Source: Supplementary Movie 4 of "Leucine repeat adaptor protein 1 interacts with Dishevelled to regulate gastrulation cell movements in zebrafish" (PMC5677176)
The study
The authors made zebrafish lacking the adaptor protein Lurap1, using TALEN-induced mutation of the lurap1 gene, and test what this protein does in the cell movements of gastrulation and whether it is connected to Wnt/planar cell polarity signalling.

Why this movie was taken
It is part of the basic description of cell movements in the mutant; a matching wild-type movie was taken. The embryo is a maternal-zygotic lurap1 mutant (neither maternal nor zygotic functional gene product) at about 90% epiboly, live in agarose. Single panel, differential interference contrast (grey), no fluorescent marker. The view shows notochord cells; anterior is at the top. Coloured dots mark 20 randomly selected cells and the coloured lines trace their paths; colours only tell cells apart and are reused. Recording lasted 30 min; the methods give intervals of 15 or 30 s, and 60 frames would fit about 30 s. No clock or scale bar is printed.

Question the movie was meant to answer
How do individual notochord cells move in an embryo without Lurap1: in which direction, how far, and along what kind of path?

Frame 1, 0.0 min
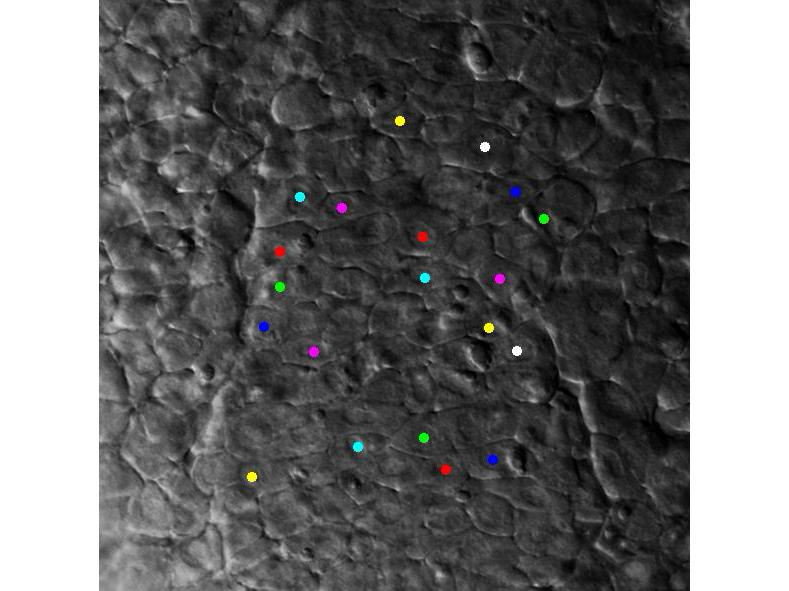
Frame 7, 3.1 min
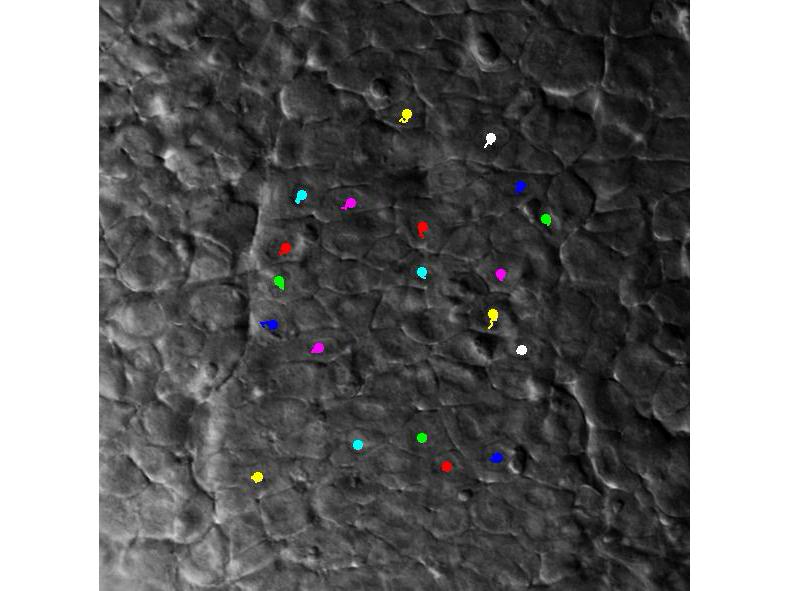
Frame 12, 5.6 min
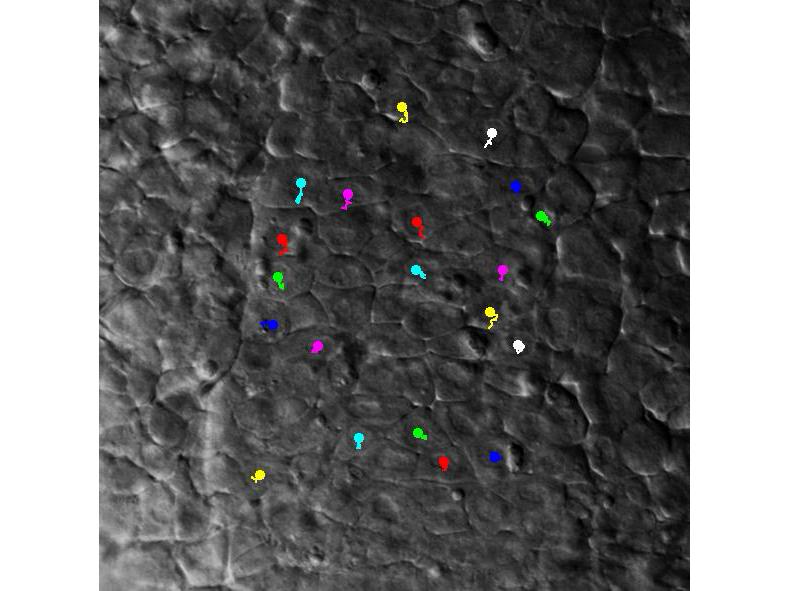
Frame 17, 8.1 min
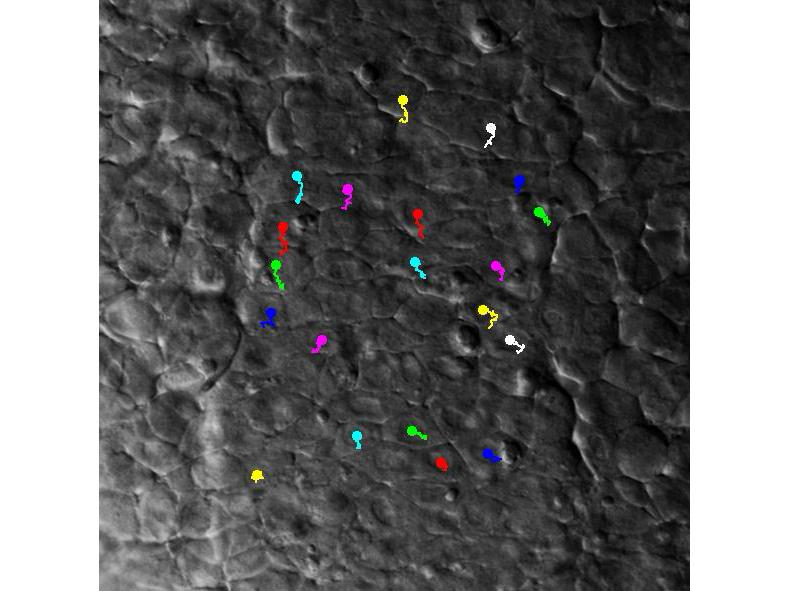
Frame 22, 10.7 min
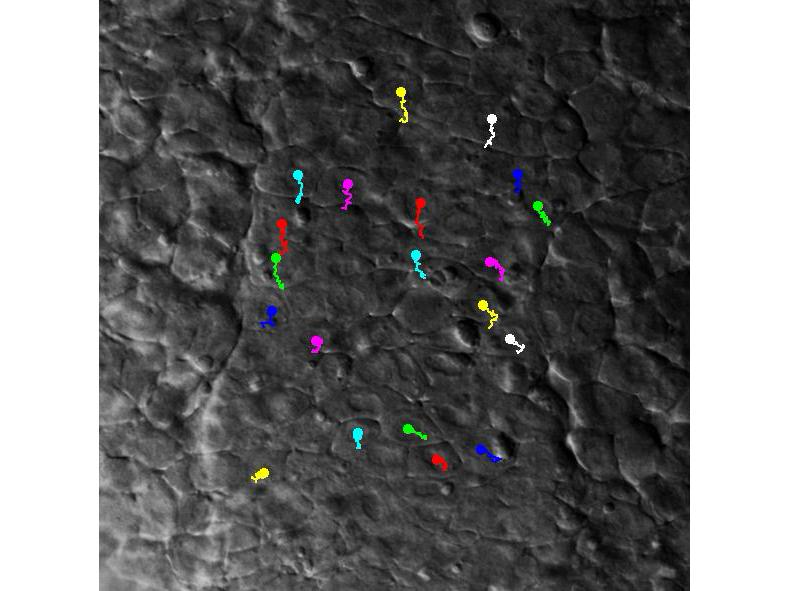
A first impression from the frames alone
Axial stretch is greatest where the plate does not narrow. Grouping the tracked cells into axial tiers (my estimate from dot positions), the gap between the front pair and the next tier grows by about 40%. Each gap further back grows by only about 14-17%. Yet the front pair ends farther apart across the axis, while the plate closes most posteriorly. Local convergence therefore cannot account for the local stretch at the head end. Possible sources are pull from more anterior tissue moving headward (prechordal plate migration is known at gastrulation), thinning or insertion from another depth, or the front pair belonging to a different tissue, since the flank boundary is unclear there. If it holds, the overall lengthening figure mixes two processes, and the mutant versus wild-type comparison depends on how many front cells were tracked.

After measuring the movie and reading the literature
Front stretch is patchy and mostly reflects sampling
In one zebrafish embryo lacking Lurap1, the two leading tracked cells pulled away from those behind, but whole-tissue flow shows the front stretching most in only 3-5 of 14 lengthwise strips, all or nearly all on the right, so two cells exaggerated a patchy, uneven flow.

As the zebrafish axis narrows, notochord cells move headward, faster the further forward they lie. The reader saw the two leading tracked cells of a Lurap1-less embryo draw away from the next tier by about 40%, much more than tiers further back, while spreading apart.

First, what counts against my reading. In the flow of the whole image, front stretch is the largest in 5 of 14 lengthwise strips, or 3 of 14 with a smaller flow window, and reaches 38% at the right flank. Random choice of cells at the same two heights gives a 49% gap in under 1% of draws. So there is some local stretch, and sampling cannot be the whole story.

The dot arithmetic is right: +49% (39% with one more cell), against 12-14% further back. But it depends on the pairing: yellow to the nearest midline cell +16%, white to the right-edge blue cell +60%.

Plate-wide, the claim fails. Front is not the largest in 9 of 14 strips, and the average strain is 17, 12 and 27% from front to rear. The method recovered 0.37 of a synthetic 0.42 front stretch, and agrees with the dots, though with a 10 px rms difference.

The likeliest account, at about 60%, is that six cells sampled a patchy, sheared flow, with individual cell motion on top. Forward flow drops toward the flanks, three of four second-tier cells lie near the edges, and the flow read at those cells gives 28-33% where the wide-band average is 15-17%. How much of the gap is shear and how much true lengthening could not be fixed: each ranges from -2 to 25%. The cause of the shear is untested.

The tier pattern appears in 0 of 2 comparison movies (wild type 25/22/34/40%, rescue 14/11/31/13%), while both have a few strips of front-largest stretch (2 and 3 of 14). The patchiness is therefore not special to the mutant.

One part of the reader's argument stands in this embryo: the front field narrows only 3-7%, against about 20% further back, so in-plane narrowing does not balance lengthening there. In-plane area also grows in the rear and in wild type, and the rescue too narrows least at the front. Pull, thinning and tissue identity need markers or depth; a report of reduced prechordal migration in this mutant weighs against pull.

The paper plots the graded advance at fixed mid-axis positions in three embryos (Fig. 2j); Figs 1 and 3 and the supplement show no strain analysis. One embryo per condition limits all of this.

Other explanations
1. Real local stretch, confined to the right front (about 25%). For: strips at x 340 and 420-440 reach 36-38%; white-blue gap +60%. Against: left strips at x 180-220 only 0-8%; similar right-flank strips occur in wild type (36-48%), so not specific to the mutant. 
2. Pull by prechordal plate (about 5%). For: published influence of prechordal plate on trailing notochord. Against: not plate-wide; prechordal mesendoderm migration is reported reduced in MZlurap1 (PMC8699034). Needs force or marker data; cannot be tested here. 
3. Thinning or entry from another depth (about 5%). For: front in-plane area +14%. Against: also up to +26% in the rear (field edge) and +5 to 15% in wild type. Needs a depth stack; cannot be tested here. 
4. Front pair in another tissue or layer (about 3%). Flow is continuous with the plate, but the flank boundary fades there; no marker, so not excluded. 
5. Tracking error or drift alone (about 2%): flow reproduces most of the displacement.

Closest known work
Nearest: PMC5677176 (source, opened): same embryo and graded forward displacement; what is left is the local strain pattern, from one embryo. PMC8481280 (passages opened): zebrafish gastrula strain maps with axial expansion and mediolateral compression; same quantity, coarser, no lurap1. PMC7609436 (passages opened): 3D flow and model, prechordal plate influencing trailing notochord at 5-8 hpf; the pull idea, not this region or mutant. PMC8699034 (passages opened): MZlurap1 epiboly delay, unstable radial intercalation and reduced prechordal migration; relevant to rivals, no strain. PMC5882663 and PMC7250581 (passages opened): convergence and extension mutants; no front-stretch claim in what was read.

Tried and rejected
Curved instead of straight fit of displacement: no support (AICc 103.4 against 102.0). My first claim that lateral position is the main cause at 80%: withdrawn after a check, because the shear and axial parts trade places with window and order, and random sampling rarely gives 49%. My first blanket claim that front stretch is not greatest: narrowed to strip averages, since 5 of 14 strips contradict it. Field-edge windows (y 490) not relied on.

